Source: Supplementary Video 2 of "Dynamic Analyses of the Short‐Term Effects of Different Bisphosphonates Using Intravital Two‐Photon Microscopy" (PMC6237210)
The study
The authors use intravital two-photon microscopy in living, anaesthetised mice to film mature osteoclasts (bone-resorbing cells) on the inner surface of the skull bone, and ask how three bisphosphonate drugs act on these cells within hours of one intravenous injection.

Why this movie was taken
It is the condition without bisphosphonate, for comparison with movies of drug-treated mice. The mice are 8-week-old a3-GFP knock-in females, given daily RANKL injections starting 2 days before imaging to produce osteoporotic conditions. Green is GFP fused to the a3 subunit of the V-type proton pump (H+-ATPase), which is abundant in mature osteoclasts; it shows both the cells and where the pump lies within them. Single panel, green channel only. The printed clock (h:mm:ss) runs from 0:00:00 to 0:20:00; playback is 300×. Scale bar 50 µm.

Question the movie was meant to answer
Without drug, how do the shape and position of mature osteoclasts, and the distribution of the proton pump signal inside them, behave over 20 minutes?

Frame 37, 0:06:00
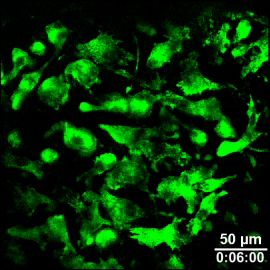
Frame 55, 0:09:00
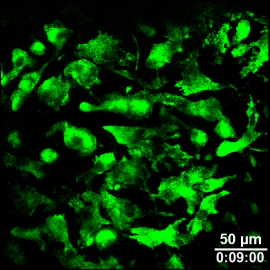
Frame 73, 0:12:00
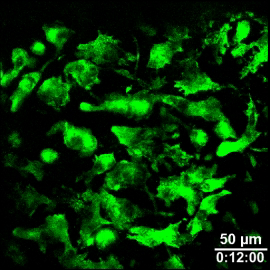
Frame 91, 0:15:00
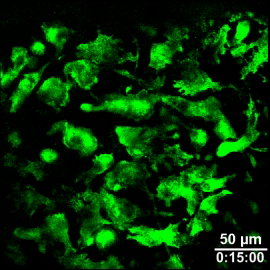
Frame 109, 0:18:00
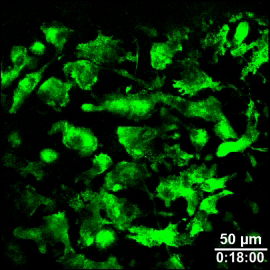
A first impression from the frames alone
Diffuse pump patch between two cells condenses into a fixed dense spot that ends up on the wedge cell's margin. Seen: at the start this junction holds a broad, diffuse a3-GFP patch that looks like the near end of the ragged central cell. It shrinks and brightens from about 5:00, and by 10:00-12:00 it is a compact oblong spot. It then stays nearly in place to 20:00 while the wedge's tip withdraws by many micrometres. The wedge's dense contracted margin comes to end on this spot, and the rest of the ragged cell thins to faint points. Known: pump travels on lysosome-related vesicles, and osteoclasts can fuse or be held at stable adhesions. Inference: the spot could be (a) an anchor point towards which the wedge contracts, (b) a pump cluster at a cell-cell contact, or (c) cytoplasm passing from one cell to the other. The notes follow the wedge's moving edge but not this fixed spot or its uncertain ownership.

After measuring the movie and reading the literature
Bright pump spot grows at osteoclast's fixed corner
In one untreated bone-resorbing cell, a small streak of proton-pump signal brightened over about ten minutes into a dense spot that did not move while another side of the cell pulled in, but other brightening and fading spots in all four movies suggest everyday reshaping rather than a special junction.

A bright pump-rich spot does appear where the first reader put it, but its history is less striking than described. At time zero a thin, sharp a3-GFP bar, about 8 by 4 µm, already marks the lower side of the patch below the wedge-shaped osteoclast. Between about 3 and 12 minutes it brightens by 59% and thickens, then holds to 20 minutes, with its peak fixed within about 1 µm from the first minute on. The wedge's tip meanwhile withdraws about 18 µm. The spot does not shrink; its half-maximum area grows from about 18 to 29-35 µm². The dimmer patch around it loses more signal than the spot gains. Drift, saturation and focus do not explain this. This is one event in one movie.

Several tests went against a neat story. Among 190 eligible spots in four movies, 25 brighten in place; they do not lose more from their surroundings than stable spots do (p 0.25), and only 13 of the 25 lose at least what they gain. Edge withdrawal near them is greater than near stable spots, but so is edge advance, and the net is no different (p 0.91). The target's own gain does not significantly follow the wedge's edge minute by minute, and most of it precedes the main tip withdrawal. Played backwards, 18 of 181 spots pass the rule, so such spots fade nearly as often as they form.

So what is supported is modest: fixed bright spots come and go where osteoclast margins are active. In this event, strong nearby withdrawal (top 1% of 190) and strong surround loss (top 4%) make local rearrangement of pump-bearing material the likeliest reading, at about one in two. Thicker or overlapping cell edges remain a serious rival, because one colour and one displayed plane cannot separate them. Anchor, contact cluster and exchange between cells are not excluded. Most brightening spots (18 of 25) border dark gaps, but stable spots do so about as often (73 of 128), and the target itself does not. Owner and cause are untested.

The source paper does not describe the spot; it scores cell deformation over 5 minutes and says that drugs change pump localization. Figure 2A's later insets leave this place out, Figure 1 concerns another reporter, and the Supplementary Figure 1 image could not be shown. Earlier work makes the elements familiar: RANKL-stimulated osteoclasts retract and fuse within minutes to hours, and a3 carries lysosomes to the cell periphery. Z-stacks with an actin marker and two-colour cells would settle ownership and clustering. As it stands, it is a real but ordinary detail.

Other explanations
(1) Overlap, fold or thicker cytoplasm, with no rearrangement of pump itself: compatible with everything seen and not testable in one plane; about 0.30. (2) Focus or display artefact: local sharpness is flat (0.036-0.039), saturation negligible, and a neighbouring apex dims over the same time; about 0.03. (3) Anchor or pivot: for, fixed spot while the tip moves 18 µm; against, no adhesion label, and spot gain does not track edge steps; about 0.09. (4) Cluster specific to cell-cell contact: for, the target itself has signal on nearly all sides (dark fraction 0.01), so it is not on a free edge; against, 18 of 25 brightening spots border dark gaps (73 of 128 stable spots do too, so spots in general show no preference), and the bridge below weakens as the spot persists; about 0.05. (5) Cytoplasm passing from ragged cell to wedge, or fusion: surround loss is compatible, no membrane boundary is visible, no test possible; about 0.03.

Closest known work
Nearest opened: PMC7938889 (passages), intravital imaging of RANKL-stimulated osteoclasts that retract processes within 20 min, meet, fuse and split. Same: RANKL, living mice, minute-scale reshaping. Differs: whole-cell reporters in tibia, no pump foci in the passages read. Left as new: only the course of one fixed a3-GFP spot beside a contracting edge. PMC6443987 (passages): same a3-GFP reporter, fixed resorbing and moving non-resorbing cells; no local spot in the passages read. PMC5928161 (passages): a3 carries secretory lysosomes to the cell periphery in cultured cells; no such time course. PMC8042231 (passages): moving osteoclasts carry vacuoles to the rear; no a3 label. PMC5775424 (abstract only): osteoblast-osteoclast contact limits acid secretion. PMC9983229 (opened, keyword search found nothing).

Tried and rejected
A loose search (fixed over the last 8 images, gain above 25) gave 31 brightening and 25 fading in the main movie; too loose, since cells moving into place count. A strict search put the target third of 54 eligible spots in the main movie; brightening/fading counts were 7/3, 7/5, 7/4 and 4/6, so only a slight excess of brightening, 25 of 190 against 18 of 181, not tested for significance. 'Spots draw from their surround' and 'spots go with retraction' were tested on 190 spots and did not hold as general rules. Wide-window wedge-tip detection failed and was replaced by row-by-row edges, with some late rows unused. The wedge-to-spot line profile changed its start after 8 min and is not used.

